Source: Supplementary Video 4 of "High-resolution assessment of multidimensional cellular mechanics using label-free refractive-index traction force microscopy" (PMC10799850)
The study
The authors develop a label-free method that reconstructs a 3D refractive-index (RI) tomogram of a living cell and of beads in the gel beneath it, then computes cell dry mass and the traction the cell exerts on the gel.

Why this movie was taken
It compares human CD8+ T cells from donor blood, resting (left; kept in medium only) or activated (right; 72 h with anti-CD3/CD28-coated beads), each on a 1.2-kPa polyacrylamide gel coated with anti-CD3 and anti-CD28 antibodies. Gel is embedded with 200-nm beads. For each cell: XZ view (top) and XY view (bottom left) in grey RI (scale 1.34 to 1.39), and an XY map of surface protein (dry-mass) density (bottom right; blue to white, 0 to 50 fg/µm²). Arrows are traction vectors; the red-blue scale gives normal traction Tz (-100 to 100 Pa). Arrow scale 200 Pa; scale bar 5 µm. Each cell has its own clock: 0 to 880 s (resting), 0 to 3580 s (activated).

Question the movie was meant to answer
How do cell shape, surface protein density and in-plane and out-of-plane traction behave over time in resting and activated T cells on this gel?

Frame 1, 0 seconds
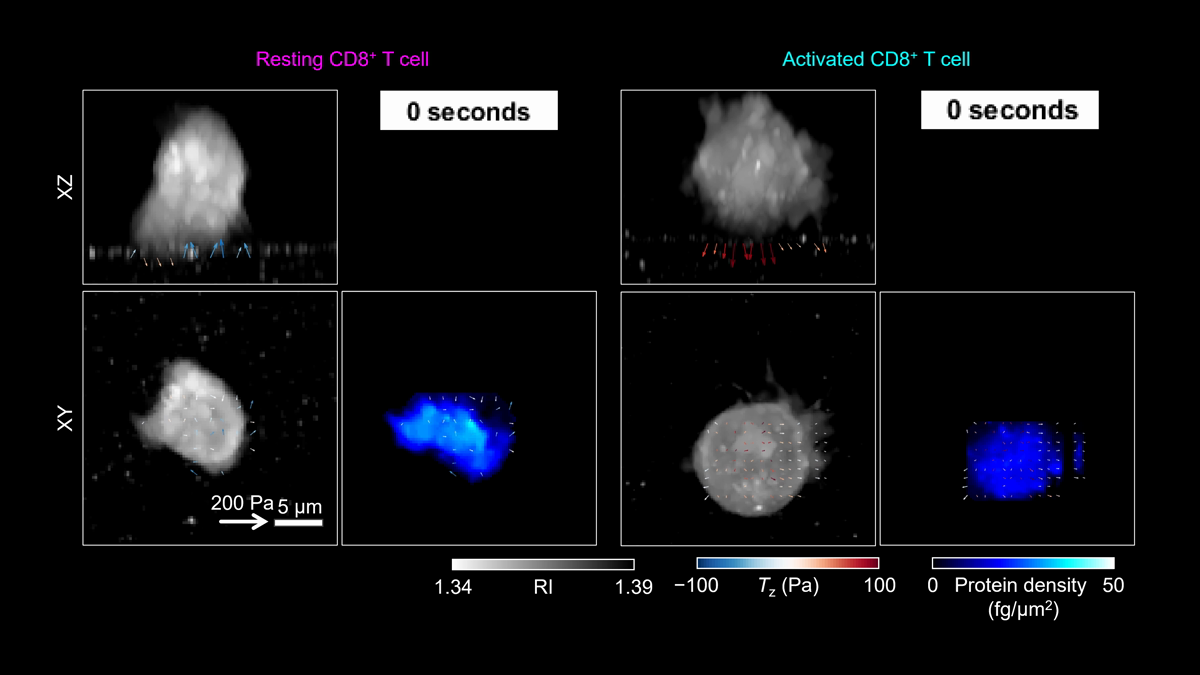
The system is a human CD8+ T cell meeting a soft artificial target. Antibodies on the gel bind CD3 of the T-cell receptor complex and CD28, triggering signalling that, in other T-cell work, remodels actin: polymerisation drives a push against the target, followed by a pull (PMC3091878). The gel carries these forces to its beads. The comparison asks whether three days of prior stimulation, which normally turns a small, quiescent cell into a growing blast, changes how the cell spreads, distributes its mass and loads the contact.

At the start, the two cells are in different mechanical states. The resting cell already sits on a broadened foot with a lobe to one side. It mostly pulls the gel upward, with weak downward push under one edge, and its basal protein is patchy, densest toward the centre. The activated cell is a rounder, larger body bearing spiky and sheet-like protrusions, mostly on one flank. It presses down strongly beneath its body, and the force vectors fan outward on both sides. A similar pattern, indentation with outward shear, was measured beneath cytotoxic T cells on soft antigen-bearing particles (PMC6946705). Its basal protein is sparser and more even, so close contact is probably still forming. Its interior also looks less dense than the resting cell's (taking brighter as higher RI, since the medium is dark), consistent with blast enlargement.

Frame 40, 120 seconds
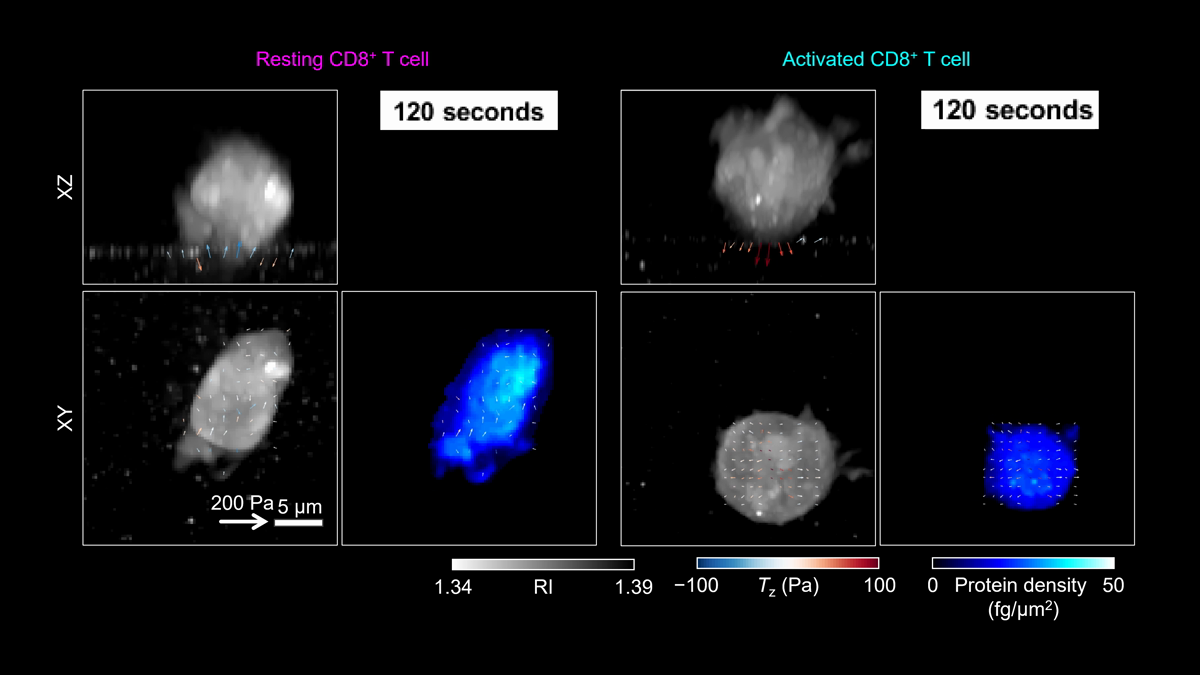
The resting cell is remaking its contact every few tens of seconds rather than spreading steadily, so the broad foot seen at the start was transient. It throws out opposing lobes by 20 seconds, draws in and stands taller through 60 to 100 seconds, then elongates and flattens by 120 seconds. Its basal protein shifts between patches, ending in a larger, denser footprint. Upward pull under the body mostly persists, weakening around 80 seconds, with downward push nearer the edges, roughly as force balance would require. Local actin protrusion alternating with actomyosin contraction probably drives this probing.

The activated cell stays round and reworks mainly its protrusions. It gives up much of its contact by 40 seconds, when its basal protein footprint shrinks to less than half, and the separate patches, probably protrusions near the gel, are gone by 80 seconds. The footprint then recovers to about its starting size by 120 seconds and is denser at its centre, suggesting closer contact beneath the body. Its downward push weakens as it becomes concentrated there, and does not recover with the footprint, so pressing does not simply scale with nearby mass and no strong pulling phase has begun.

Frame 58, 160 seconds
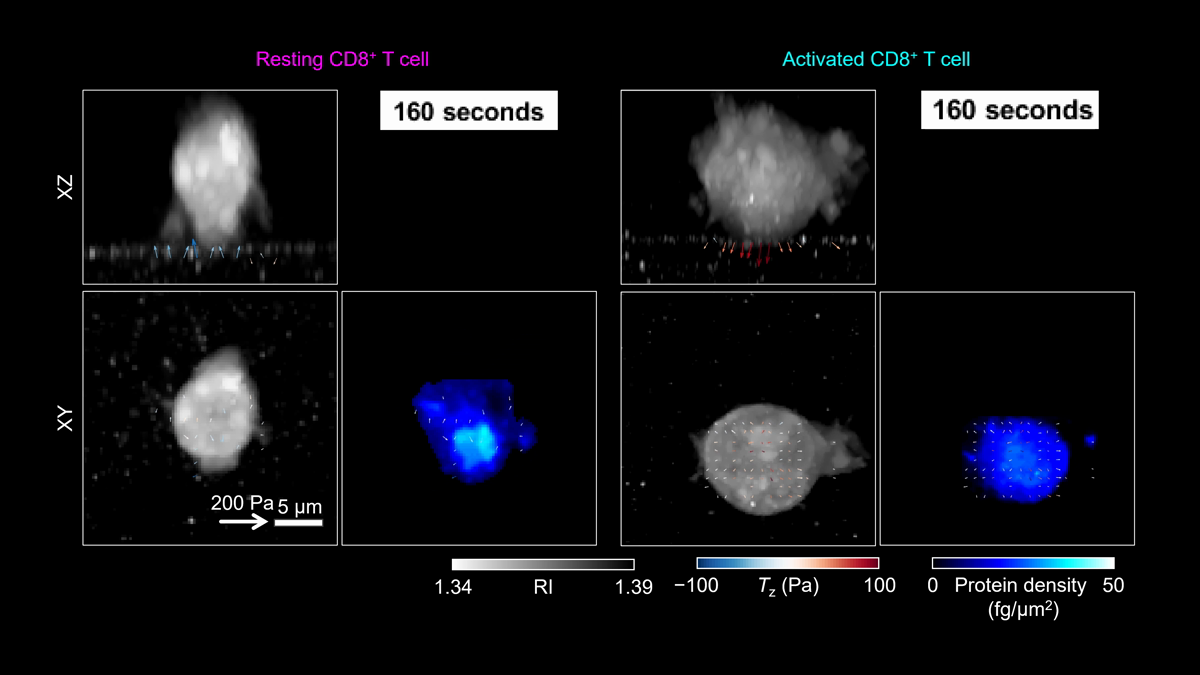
The resting cell abandons its elongated, flattened shape within 20 seconds, supporting the view that it probes rather than commits to spreading. Its body rounds up and stands tall by 140 seconds while a flank lobe reaches down to the gel. By 160 seconds thinner extensions flank the body, and basal protein has gathered into one dense, off-centre core within a sparser footprint (one straight edge looks cropped, so its area is uncertain). Upward pull persists under the body and the downward push near one edge fades, as if the retracting cell were tugging on adhesions it has kept. Actomyosin contraction probably drives this, though partial detachment could contribute.

The activated cell instead builds on one flank: its protrusion thickens into a broad, tapering extension, and a separate protein patch beneath it suggests that the tip has come near the gel. Its central footprint changes little, while strong downward push spreads across more of the base. It is still pressing, not pulling, perhaps through actin-driven pushing beneath a stiff, rounded body.

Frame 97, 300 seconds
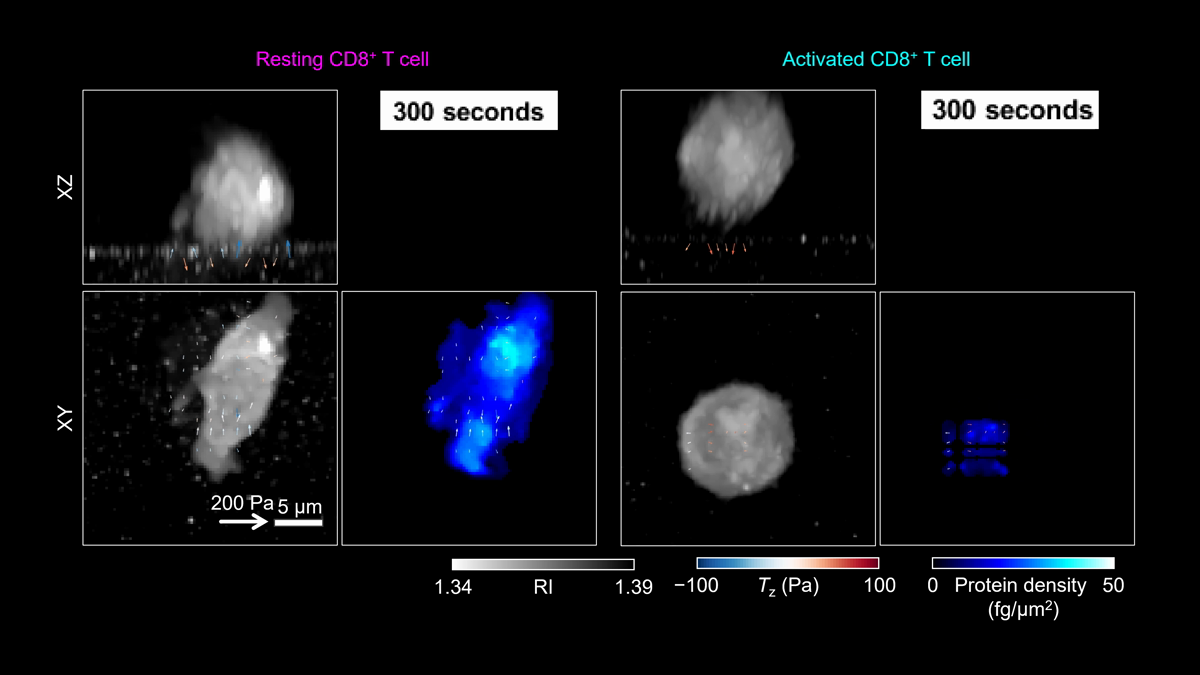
The resting cell keeps a compact, upright body through about 260 seconds, then switches quickly to spreading. At 200 seconds it nearly unloads the gel although its footprint is about as large as before, so contact and force can come apart, probably through a lull in contraction. It leans to one side by 280 seconds and by 300 has stretched into a low, elongated shape with a much larger footprint. Basal protein now gathers near both ends, and forces beside the lower focus point along the cell toward its middle. Upward pull is mixed with downward push, so the cell is probably shortening between two anchored regions while actin extends its edges. Whether this elongation lasts is still open.

The activated cell loses its commitment to the gel instead. Its flank extension is replaced by one on the opposite side by 180 seconds, which is withdrawn by 240. Meanwhile the body swings more than 4 µm across the gel by 240 seconds and back by 280, as a cell held by few attachments would. It then rounds and rises, narrowing toward its base as push weakens, and very little dense basal protein remains by 280 to 300 seconds; the footprint's straight gaps look like masking. The closer contact inferred earlier therefore did not consolidate. Thin, unresolved processes may still transmit the residual push, though reconstruction error could contribute.

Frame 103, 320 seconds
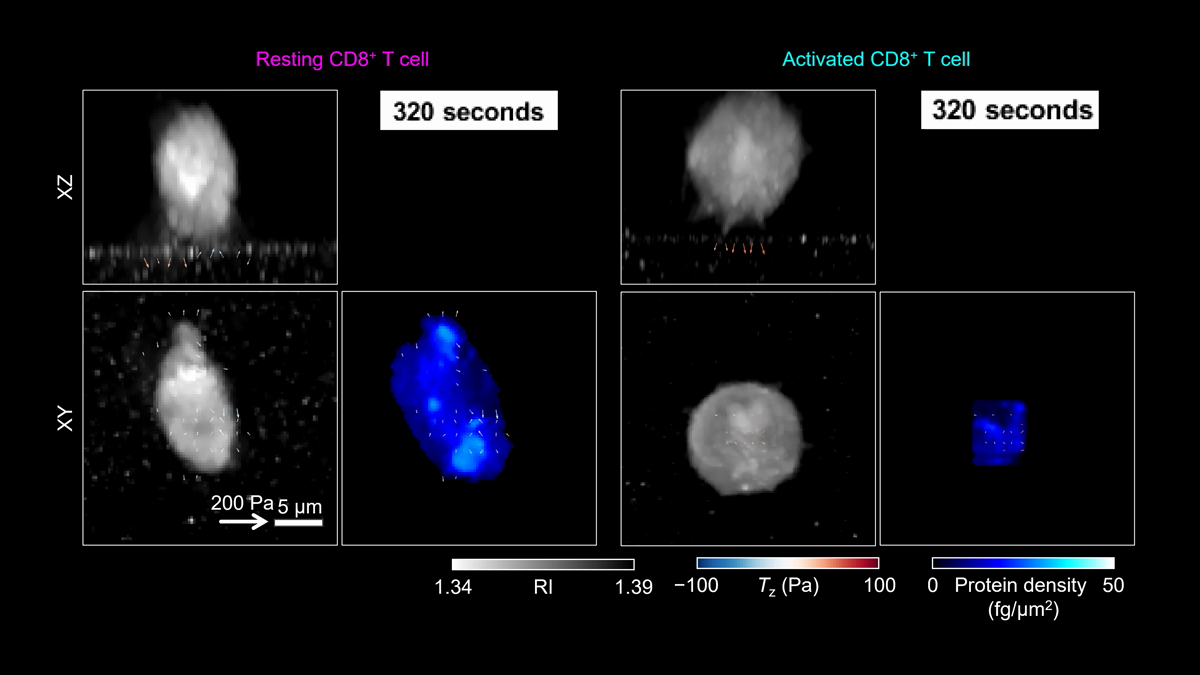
The resting cell gives up one of its two contact regions and swings about the other. The dense protein focus at its lower end stays almost in place, while the opposite end lets go of its denser patch and re-forms about 9 µm to the side, all within 20 seconds. The body rises and becomes more compact, but a thin skirt still slopes down to a broad footprint, so it retracts without losing contact. Upward pull drops sharply, leaving weak mixed forces, many clustered around the retained focus. Release of the strained end has probably unloaded the gel while local actomyosin pulling continues at the surviving anchor. The elongation seen at 300 seconds was therefore brief.

The activated cell stays rounded and raised, but tapered processes now reach down from its base toward the gel, with downward push beneath them. This favours the idea that thin processes carry the residual load, though basal protein remains sparse and the footprint's straight edges make its area unreliable.

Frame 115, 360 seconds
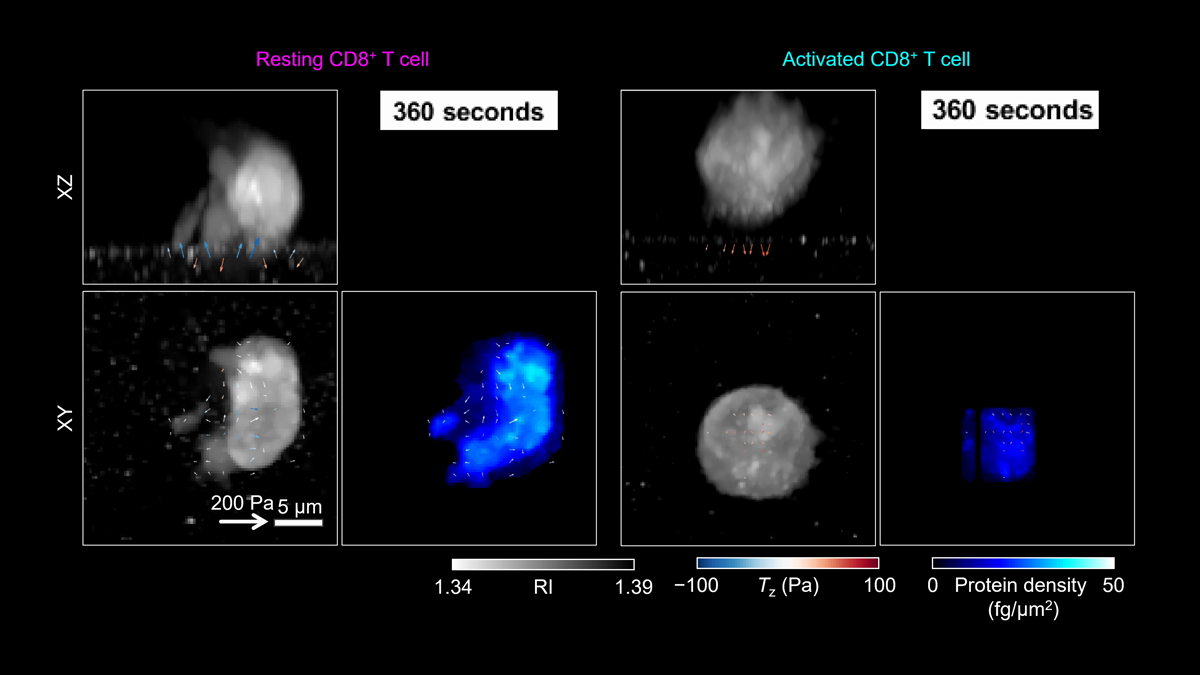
The resting cell carries its body across the gel through a lobe planted first. By 340 seconds it has kept two dense protein foci and pushed a low lobe over the one at its lower end, while upward pull returns. Within the next 20 seconds the body shifts about 7 µm toward that side, leaving slender processes sloping back to the gel. Basal protein changes from two foci into a broad, dense crescent that includes the lower anchor region, so the retained anchor has probably become part of a larger contact. Strong upward pull lies beneath both the body and the trailing processes, suggesting that actomyosin contraction strains old adhesions as actin-driven protrusion builds new ones. The processes could be retraction tails or fresh probes.

The activated cell remains raised and round with sparse basal protein. Its tapered basal processes have largely disappeared by 360 seconds, yet downward push persists, which weakens the idea that those visible processes carry the load. Finer, unresolved contacts or reconstruction error remain possible.

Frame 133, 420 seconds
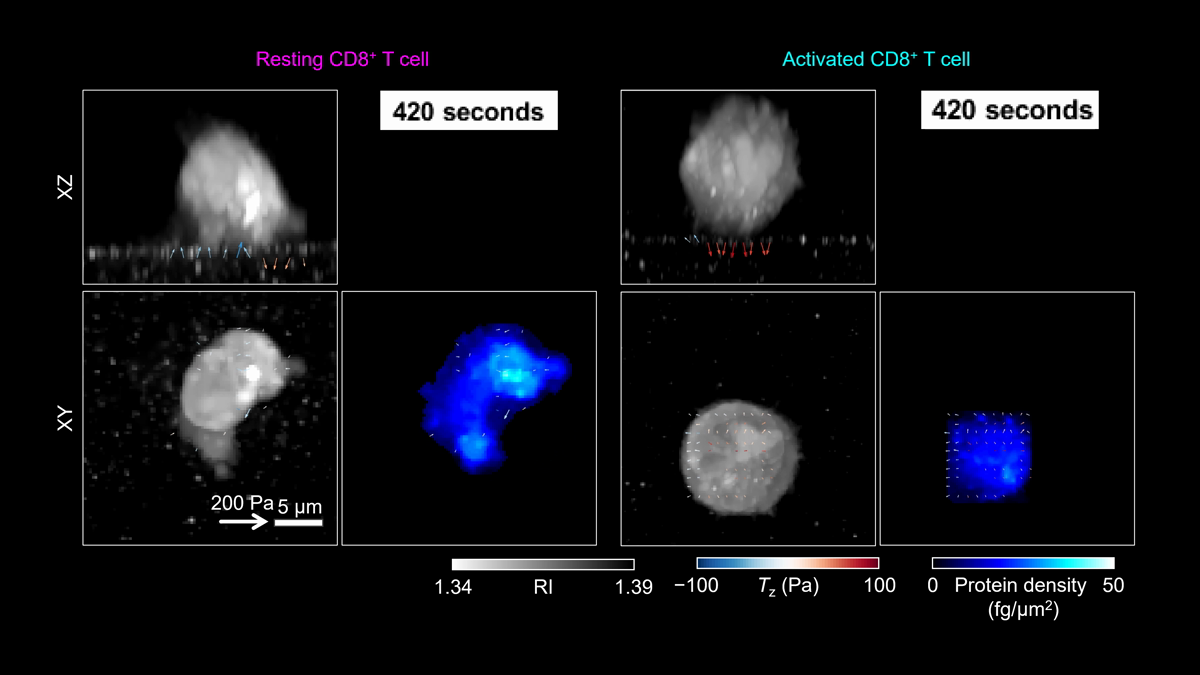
The resting cell tests and abandons another foothold, so the shift toward one side at 360 seconds was not lasting migration. By 380 seconds a trailing process has thickened into an arch with a bulbous tip, above a separate protein patch, which makes it look more like a fresh probe than a retraction tail. By 400 seconds the arch has merged into the body and protein has split into separated foci. By 420 the body is upright again and set back a few micrometres, with protein densest beneath one flank and a smaller focus at the other end. Upward pull under the body now faces downward push under the new flank lobe, probably because actomyosin lifts older contacts while actin drives the lobe outward.

The activated cell is settling back toward the gel. Its body sinks slightly, basal protein becomes broader and denser, and downward push strengthens together with weak upward pull at one edge. This favours renewed real contact over reconstruction error alone, although the straight-edged footprint still cannot give a reliable area.

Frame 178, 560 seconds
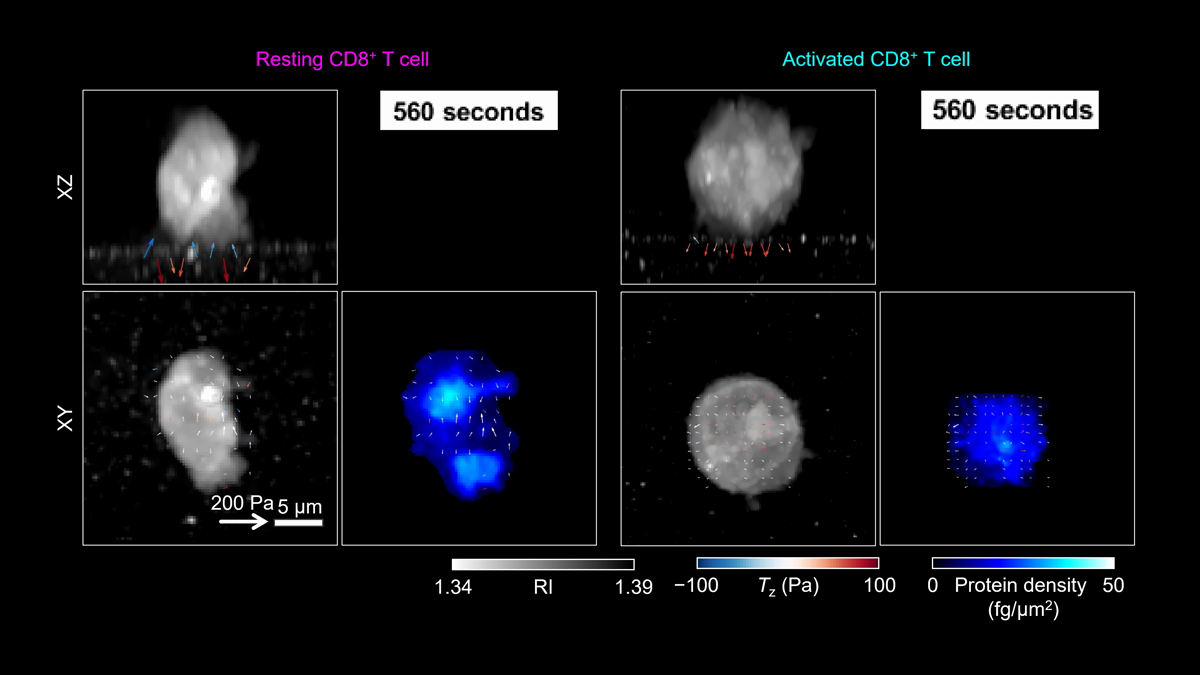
The resting cell keeps two anchorage regions but repeatedly reconnects and separates them. Its basal protein forms two foci at 440 seconds, a continuous dense band at 460, two foci with a sparse waist at 480, a joined contact at 500, and two foci again by 560. A thin side process seen at 480 is gone by 500, consistent with continued probing. By 560, in-plane forces beside the waist point mainly from the smaller focus toward the larger one, while strong downward push and upward pull occur close together. The cell is probably contracting actomyosin between its anchors, with the body bending or pressing the gel locally, but the net direction of movement stays unsettled.

The activated cell first backs off, its footprint shrinking at 440 to 460 seconds, then settles more firmly. By 560 its base meets the gel, basal protein is broader and denser at the centre, and downward push spans a wider area. Contact is therefore building slowly and reversibly, still by pressing more than pulling.

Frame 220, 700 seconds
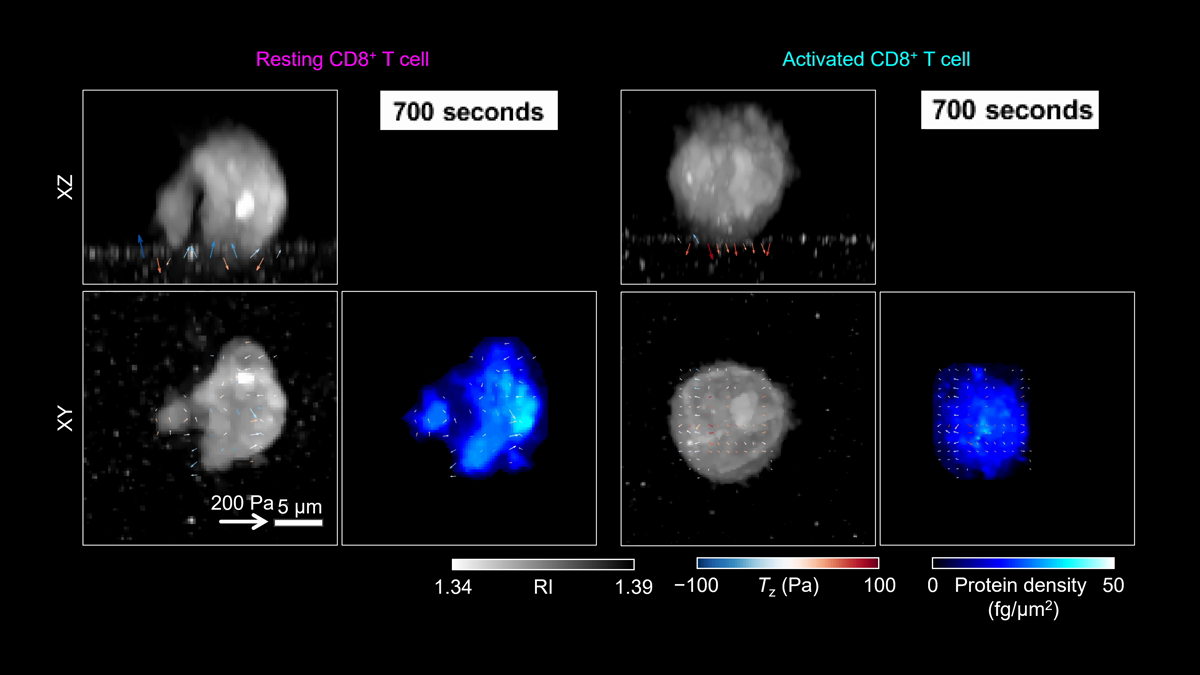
The resting cell relocates by planting a new foothold and then swinging its body onto it. By 600 seconds it joins its two protein foci and extends a low lobe that adds a patch of basal protein. It then stretches along this axis by 620. By 660 protein has thinned under the old end while staying dense at the new one, and the body bends into an arch. By 700 the body lies about 8 µm from its 600-second position, over a broad, dense contact. A small lobe with its own protein patch remains behind, with upward pull near its outer edge, so the rear has probably not fully released. Actin-driven extension followed by actomyosin shortening and rear unloading would explain this sequence, although earlier shifts reversed.

The activated cell keeps building its contact while creeping. Its basal protein footprint grows by about a quarter, from roughly 77 to 96 µm², and becomes denser as the body sinks a little further, so the attachment regained earlier is still being extended. Body and footprint move together by roughly 2 µm while the beads outside the cell stay in place, so the cell itself has shifted. Broad downward push continues, with only weak upward pull at one edge: a wider contact still brings no clear pulling.

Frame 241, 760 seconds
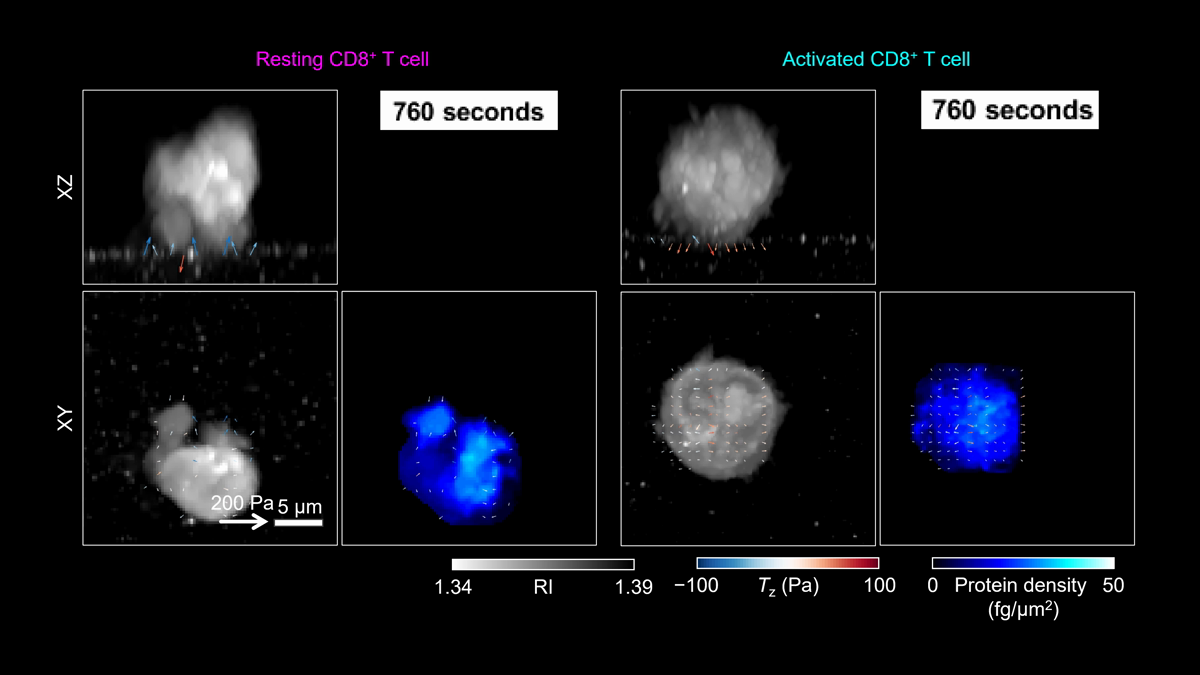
The resting cell repeats its plant-then-swing cycle, this time around an anchor it does not give up. The small lobe and its protein patch, which I called an unreleased rear at 700 seconds, stay in place throughout and now look more like a pivot. The body draws toward that lobe by 720 seconds, then rounds up by 740 while a low lobe grows out on another side, carrying basal protein with it. Within the next 20 seconds the body jumps about 7 µm onto that new foothold, and a broad, dense contact forms beneath it. Strong downward push at 720 gives way to mostly upward pull under the body and beside the anchor, probably because actomyosin shortening hauls the body over against adhesions that still hold.

The activated cell widens its contact modestly. A low flank process reaches toward the gel and sparse basal protein extends about 2–3 µm beneath that side, while the denser centre hardly moves, favouring local extension over drift. Downward push persists but weakens slightly, so the wider contact brings no clear pulling.

